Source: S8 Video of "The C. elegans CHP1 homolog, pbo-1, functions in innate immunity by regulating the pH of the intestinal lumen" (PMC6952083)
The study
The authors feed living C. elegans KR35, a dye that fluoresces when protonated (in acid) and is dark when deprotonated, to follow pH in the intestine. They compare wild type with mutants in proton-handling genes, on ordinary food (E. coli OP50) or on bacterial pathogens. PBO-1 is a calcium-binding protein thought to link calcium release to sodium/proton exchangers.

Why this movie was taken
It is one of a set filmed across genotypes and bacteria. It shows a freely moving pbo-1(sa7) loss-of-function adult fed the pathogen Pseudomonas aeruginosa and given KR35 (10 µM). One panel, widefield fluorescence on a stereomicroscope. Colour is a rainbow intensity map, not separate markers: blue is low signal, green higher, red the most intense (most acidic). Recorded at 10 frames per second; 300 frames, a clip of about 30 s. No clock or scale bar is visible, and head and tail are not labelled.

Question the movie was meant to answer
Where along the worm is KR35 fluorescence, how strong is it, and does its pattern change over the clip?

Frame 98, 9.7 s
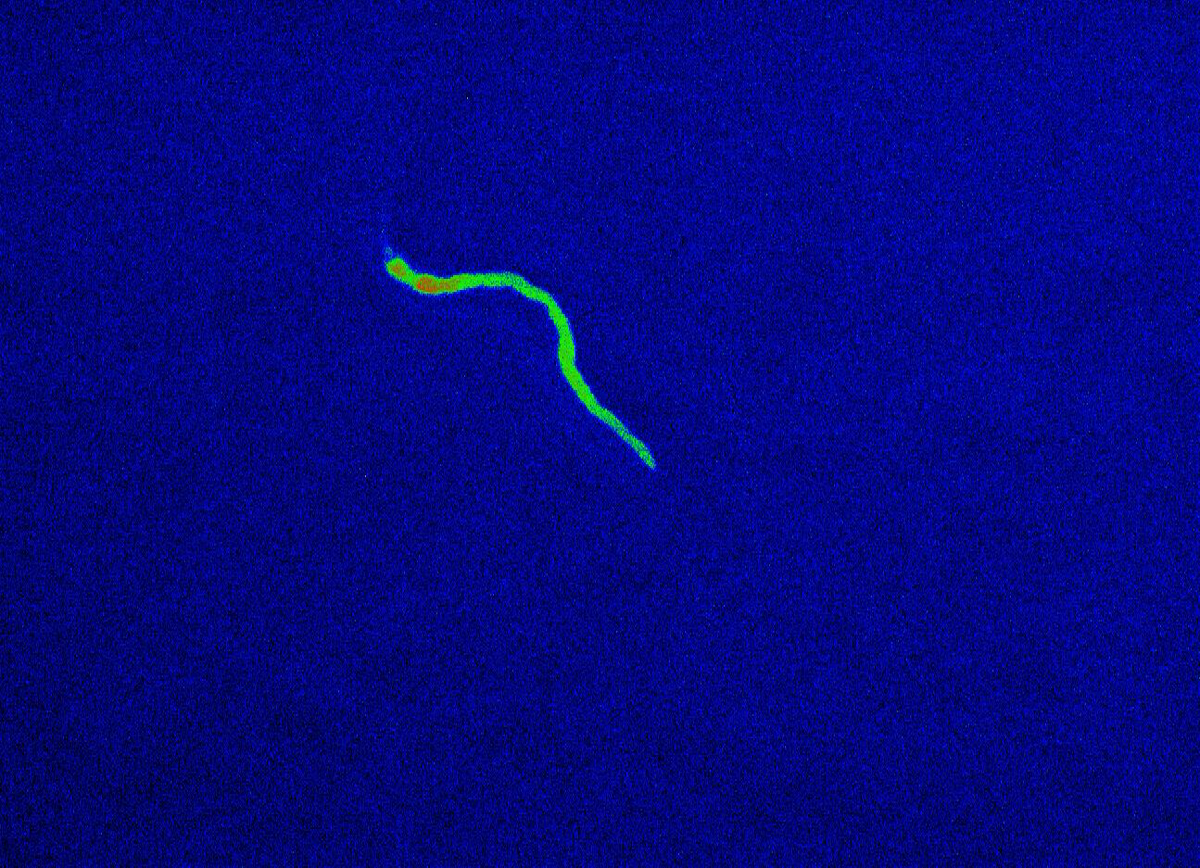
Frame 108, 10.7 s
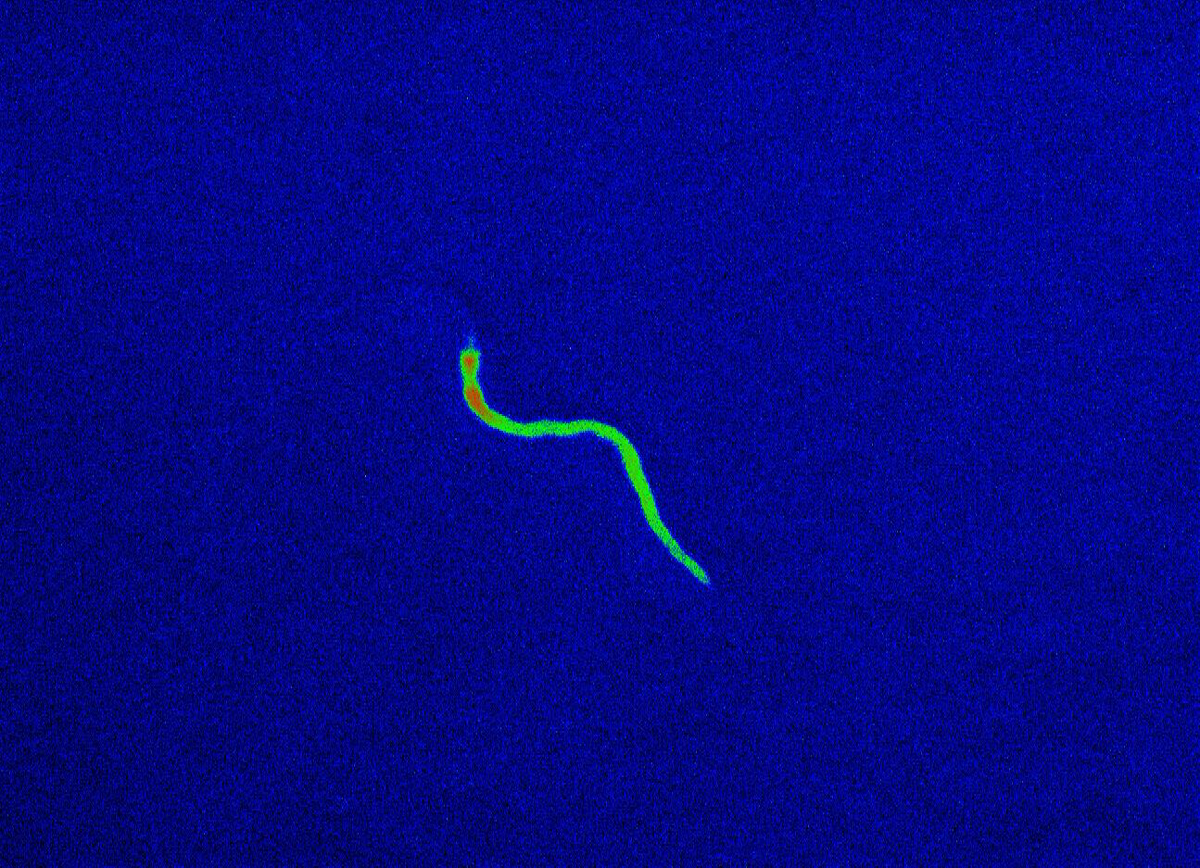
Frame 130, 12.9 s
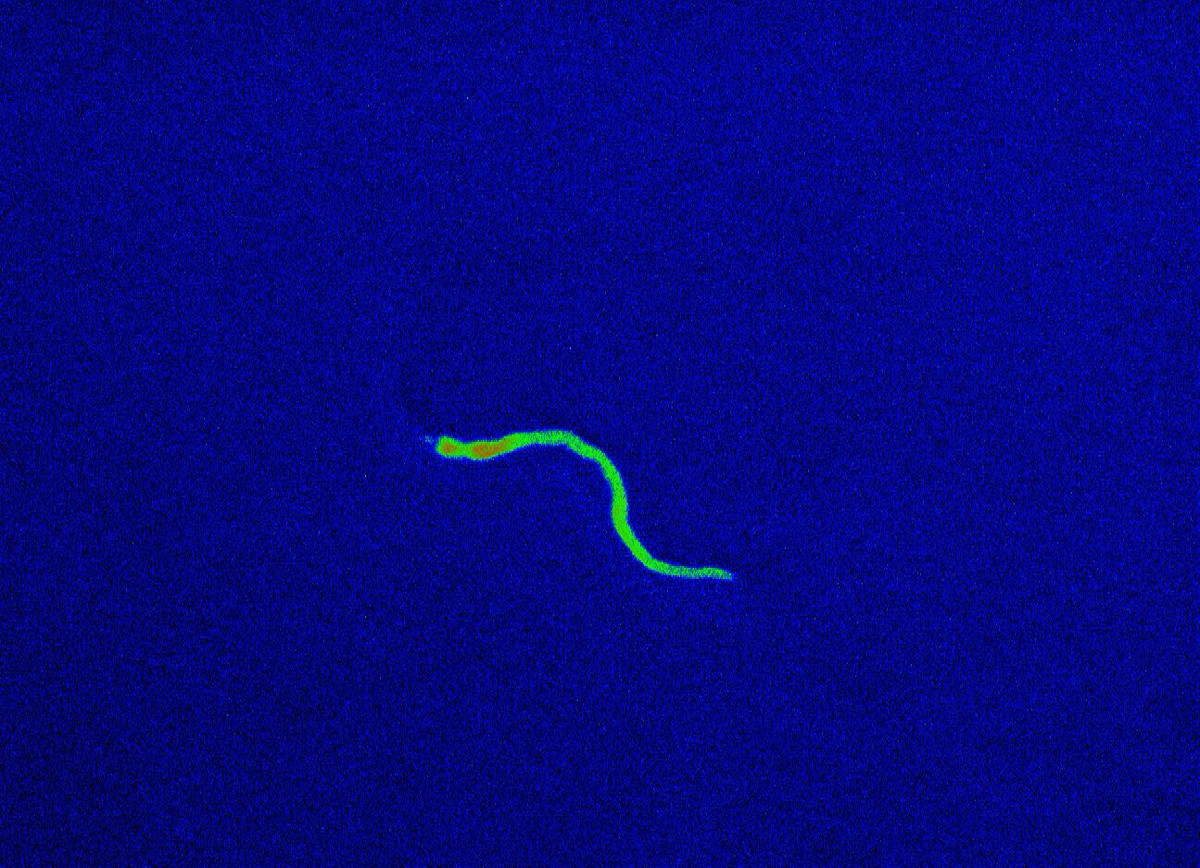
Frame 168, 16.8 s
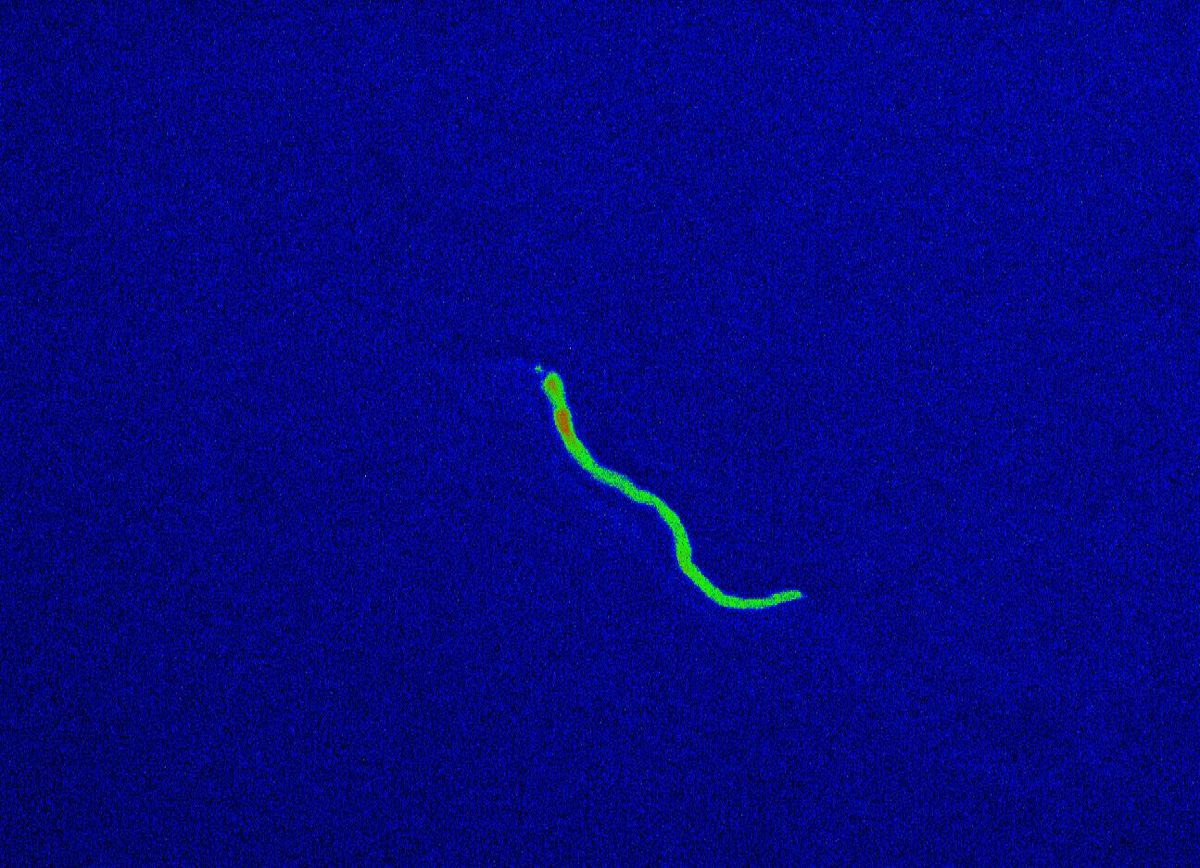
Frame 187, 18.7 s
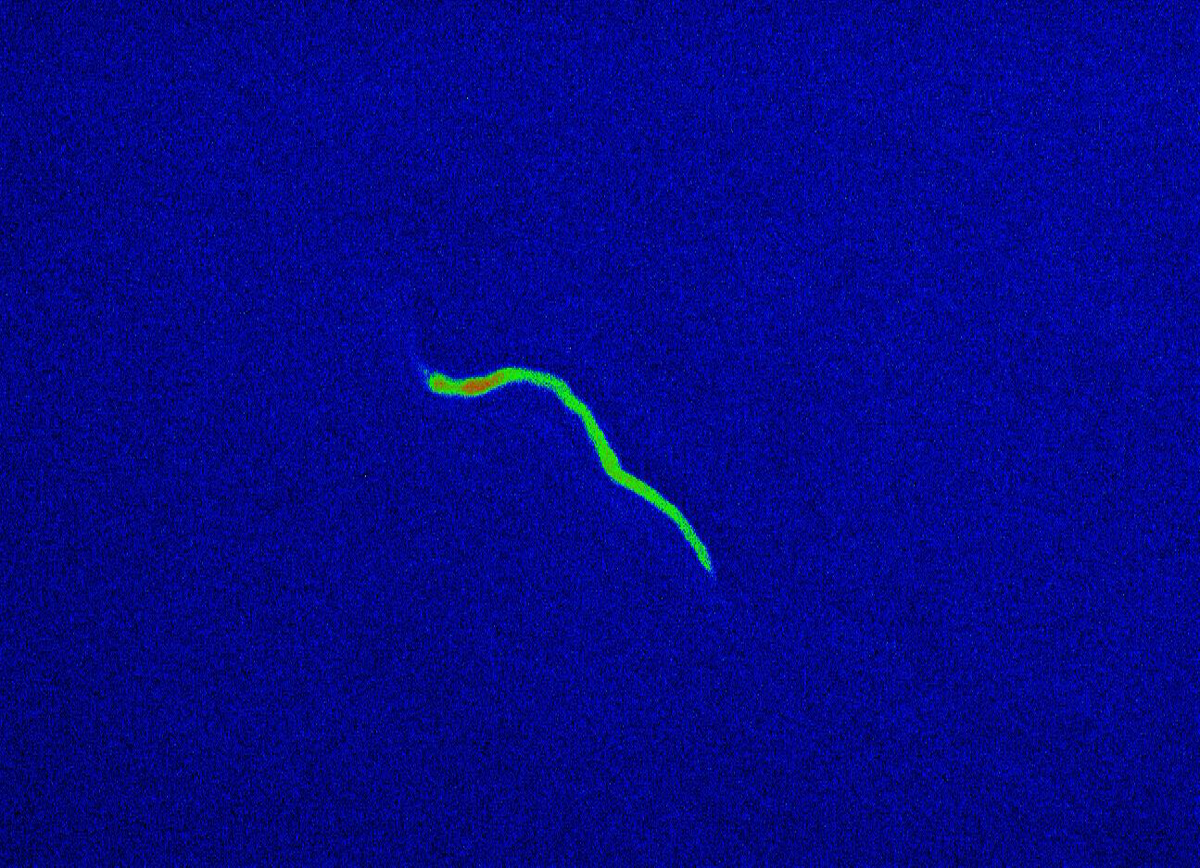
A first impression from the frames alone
Probable expulsion with no luminal acid wave before, during or after it. The frames show the posterior gut crumple at about 14.4-14.6 s, and a small detached KR35 spot appears behind it at 14.6 s and is gone by 14.8 s. No front of protonated dye travels along the lumen around the event or in the 15 s after it, and the anterior does not brighten at the event. In wild type, other work links calcium-driven motor steps to proton movements and a brief anterior acidification. Inference: without PBO-1, the muscle output of a defecation cycle can run while the luminal proton wave is missing, on a pathogen as well as on ordinary food. The anterior is already bright, so a small added acidification could be hidden.

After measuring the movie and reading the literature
Mutant worm seems to defecate without acid wave
In one film of one worm lacking PBO-1 on a pathogen, the rear gut crumples once and a faint dye spot is left behind with no large acid surge at the front of the gut, which joins two facts the source paper already states: these mutants lack the acid wave and still defecate.

First, what could not be tested: the clip has no transmitted light, calcium signal or ratiometric pH. Expulsion is therefore inferred, from one event in one animal.

In C. elegans a calcium-timed cycle ends when enteric muscles squeeze the rear gut and expel waste. In wild type, KR35 shows acid reaching the front of the gut during this cycle (the MAT). Does a pbo-1(sa7) worm on P. aeruginosa expel without it?

The event is there. In frames 146-148 the last part of the gut buckles, and by 149 it is smooth. A faint spot appears behind the tail at 147 and stays at the same place, fading, through 149. A peak that persists like this occurs in 1 of 274 pairs of sharp frames. The rear gut brightens at the same moment, a rise matched in 7 of 275 windows; two are the event and five lie near stage jumps or a partial exit. Against this, my shape scores and gut length did not single out the buckle, so the buckle itself rests on the images. I put expulsion at 80%.

The front of the gut does not brighten: -0.006 at the event, -0.029 over 3 s, within the movie's range. The method sees a wild-type wave in S1, where the rear pinches as the front fills. A step under about 0.06 would escape it. Two details go against the first reader. A weak band runs from mid gut to rear about 12 s before the event, opposite to a MAT, and the rear stays somewhat brighter afterwards. Both are unexplained.

The interpretation is partly supported. Absence of a large wave is seen. That PBO-1 loss caused it here is untested, because Table 1 gives wild type on P. aeruginosa 0 of 20 animals with MATs. Yet S6 is presented as such a MAT and shows faint anterior brightening, so table and movie disagree.

Little is new. The source paper says pbo-1 animals show no pH oscillation on food or pathogen and that these mutants still have expulsion events. A later paper notes no proton wave with calcium oscillations and cycle length largely unaffected. Figs 5 and 6 are confocal stills without a time course. What remains is one filmed example in a pathogen-fed animal. Transmitted light over several cycles, scored blind, would settle whether it was an expulsion.

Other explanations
1. Ordinary bend or twitch plus a chance speck (about 15%). For: shape scores not exceptional; n = 1. Against: crumple visible in crops; spot persistence 1 of 274 frame pairs; simultaneous posterior rise.
2. Stage-motion ghost makes the spot (about 4%). For: the other strong tail-window peaks that I viewed are ghosts. Against: 147-149 are sharp, with the spot fixed within about 4 px.
3. Small acid rise hidden (about 10%). For: anterior already near red, nonlinear map, widefield, KR35 pKa 3.5; steps under about 0.06 undetectable. Against: anterior index goes down slightly, is not pinned, and does vary upward elsewhere.
4. Pathogen alone removes the wave (about 35% as sufficient cause here). For: Table 1 wild type 0 of 20 on P. aeruginosa. Against: S6 is labelled a wild-type MAT on P. aeruginosa and shows faint anterior brightening; pbo-1 on E. coli also 0 of 15.
5. Posterior brightening is tissue or content bunching, not pH: likely for the 0.3-s peak (about 85%, inferred); the raised level that follows is unexplained.

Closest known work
Nearest: PMC6952083 (opened, source): same mutant, dye and pathogen; states wave loss and continued expulsion separately. PMC9374441 (opened, eLife 2022): says pbo-1 mutants have a highly acidic lumen and no proton wave while calcium oscillations and cycle length are largely unaffected; same dissociation, cited not filmed, not on a pathogen. PMC4657007 (opened): posterior contraction lost in pbo-4 and pbo-5 while some cycle-linked backward motion remains; other genes, no lumen pH. PMC2350219 and PMC1203977: tried, not available, not read. Left as new: only the alignment of one probable expulsion with KR35 in one pathogen-fed animal.

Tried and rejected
Zigzag, cubic-residual and gut-length measures as crumple detectors: none isolated 146-148. Full five-movie kymographs returned no output; reduced ones replaced them, with S2 end assignment flipping near frame 123 and S7 poorly traced. A redness filter for sharp frames still passed some ghosts, e.g. 293. No near-duplicate consecutive frames.

